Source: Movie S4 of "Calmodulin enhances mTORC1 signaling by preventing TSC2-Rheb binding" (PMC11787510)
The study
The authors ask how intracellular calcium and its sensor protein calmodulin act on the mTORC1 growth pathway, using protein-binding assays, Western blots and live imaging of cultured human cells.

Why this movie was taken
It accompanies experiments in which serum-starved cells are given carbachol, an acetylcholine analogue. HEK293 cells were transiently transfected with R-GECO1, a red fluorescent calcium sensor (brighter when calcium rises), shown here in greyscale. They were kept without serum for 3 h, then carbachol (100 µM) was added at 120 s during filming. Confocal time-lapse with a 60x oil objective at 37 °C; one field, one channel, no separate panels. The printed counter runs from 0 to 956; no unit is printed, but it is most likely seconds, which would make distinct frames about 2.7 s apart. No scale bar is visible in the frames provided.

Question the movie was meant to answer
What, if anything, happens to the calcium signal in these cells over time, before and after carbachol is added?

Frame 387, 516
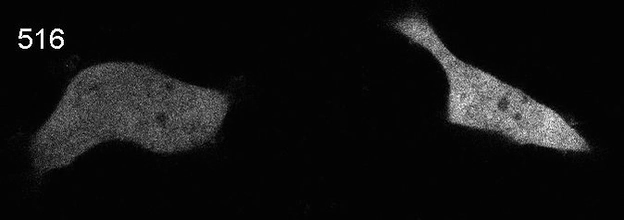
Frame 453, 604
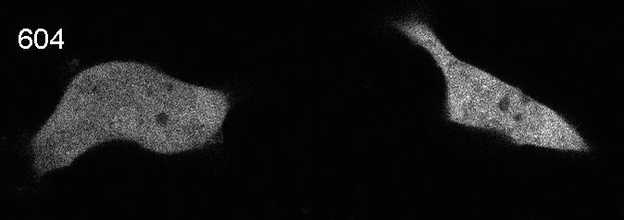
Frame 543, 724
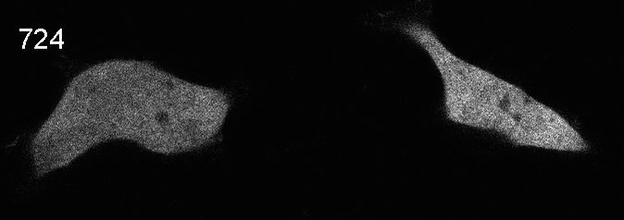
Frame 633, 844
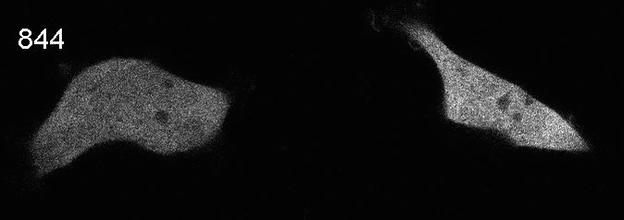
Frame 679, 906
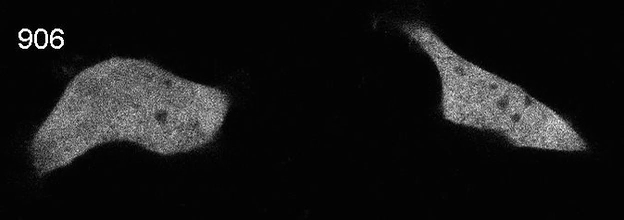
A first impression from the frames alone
Calcium reactivates minutes after the first surge, and the broad cell's episodes grow. Seen: both cells return to within about 10% of rest by 300, then become active again without a visible new trigger. The broad cell's episodes reach about 1.6, 1.8 and 2.0 times rest near 608, 686 and 911, so they grow rather than fade. The last clears in about half a minute, far faster than the first surge. Established: muscarinic signalling can drive repeated IP3-dependent release, and 100 µM carbachol usually gives one peak with a falling shoulder. Inference: store refilling or recovery from desensitisation gradually restores regenerative release. Calmodulin would then get several later inputs after one strong pulse, which matters for when mTORC1 is sampled.

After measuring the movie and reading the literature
Calcium rises again minutes after carbachol's first surge
After one large calcium surge when carbachol is added, both of the two filmed cells go quiet for a few minutes and then become moderately active again; this is real and already visible in the paper's averaged graph, but it is not shown to keep growing and its cause was not tested.

The tests that would show the cause (vehicle, receptor block, calcium-free medium) do not exist here, so this report establishes what two cells in one movie did, not why.

Carbachol acts on muscarinic receptors to release stored calcium. Both cells respond within seconds, fall to rest, and later become active again. That late phase is real in 2 of 2 cells. Against resting noise of 1-2%, the broad cell is at 1.08 and the slender cell at 1.02 times rest by 290-340 s. The broad cell ramps from about 480 s and peaks at 1.64, 1.83 and 2.07 (608, 686, 910 s); the slender cell reaches 1.20-1.34 between 510 and 793 s. The rises fill the cell; spot contrast, background and saturation exclude the obvious artefacts for the broad cell. The slender cell spreads, so its slow level is less secure.

Two parts of the first description fail. The 608 and 686 s peaks are one notched hump, so growth means two humps in one cell, while the other declines after 694 s. And the last episode does not clear faster: 2.0 to 1.45 takes 35 s late and 37 s early, with the cell still at 1.40 when filming ends.

Continued receptor and IP3 signalling with calcium entry fits best. HEK293 cells oscillate for many minutes in lower carbachol, broad spikes can emerge late in modified cells, and IP3 production can last an hour without reported desensitisation. Against this, high doses are said to give plateaus, and 118 s of baseline cannot exclude spontaneous or imaging-evoked activity. A shared stimulus remains possible: slow components correlate (r = 0.52), though fast ones do not significantly (p = 0.11).

The paper calls the response transient, but its Figure 6B plots late mean peaks near 610-690 and 912 s. That curve matches the equal average of these two cells (r = 0.98), and none of 5,000 simulated sets with ten unsynchronised cells did so well. Its SD and its values before 260 s are somewhat higher than two cells give. The twelve traces may be regions of these cells or closely synchronous cells; they are not clear independent replication.

S6K1 was blotted at 15 and 30 min, so any contribution of the late phase to mTORC1 is untested. Overall: a genuine, already plotted, undescribed late phase of a familiar kind. Next test: atropine at about 400 s, with a vehicle arm and many identified cells.

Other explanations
1. Spontaneous or imaging-evoked calcium activity (light, starvation, drying). For: late onset, no vehicle control. Against: quiet for 118 s before drug, but that is too short to test it. About 15%.
2. Paracrine or shared stimulus. For: broad humps near 600-700 s overlap in 2 of 2 cells (raw r = 0.52; shift test nominally p = 0, but with very few humps). Against: high-pass r = 0.16, p = 0.11; the 793 s and 910 s events are each largely in 1 of 2 cells. About 10%; may coexist with the main explanation.
3. Focus, shape or thickness change. Against: integrated intensity rises equally in the broad cell, spot contrast steady. Under 5% for the broad cell; up to 20% for part of the slender cell's slow level.
4. Display scaling, laser or splicing. Against: background flat, cells diverge, no repeats. About 1%.
5. pH or photophysics of R-GECO1. The sensor is pH-sensitive (established knowledge). Could add to the ramp, not readily to the 20-30 s event at 910 s. No calcium-insensitive control, so untested. About 5%.
6. Recovery from receptor desensitisation (a form of carbachol-dependent signalling). PMC5276804 reports no M3 desensitisation (engineered line, 30 µM). About 10%.

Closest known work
NEAREST: PMC11787510 (source, opened): Fig. 6B plots the same late rises as a mean without describing them.
NEAREST OUTSIDE: PMC7229178 (opened, passages): wild-type HEK293, 10 µM carbachol, sustained oscillations in 65% of cells, about 6 per 14 min, plateaus in 26%. Same cell type, agonist and duration; differs in lower dose, Fura-2, HBSS. It describes 30-100 µM as plateau-dominated.
PMC12341962 (opened, passages): 10 µM carbachol, broad spikes emerging later and raised baselines; differs in STIM1/2 knockout.
PMC12373179 (opened, passages): HEK293, 3-15 µM carbachol, immediate spike then stochastic trains with cell-specific amplitude behaviour; differs in dose.
PMC5276804 (opened, passages): HEK-PR1, sustained 30 µM-1 mM carbachol, IP3 sustained 60 min, no M3 desensitisation; late re-rise not examined in the passages read.
PMC9007940: search result only, not opened.
LEFT AS NEW: at most the specific course, a trough to rest and then broad rises at 100 µM in serum-starved wild-type HEK293, in 2 cells. Ten searches found no description of it, a limited search.

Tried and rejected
Growth across cells: not supported, 0 of 2 cells. Faster clearance of the last episode: rejected at matched levels, 35 against 37 s. Edge, area and focus explanations: tested and rejected for the broad cell, only partly for the slender cell. Fast synchrony: not significant, p = 0.11; slow correlation present, r = 0.52. Fig. 6B as 12 independent cells: not accepted; unsynchronised simulation never matched it, though SD and early values do not fit two cells perfectly. Controls in other movies: none usable. Figure files were not in the sandbox, so Fig. 6B was read by eye.

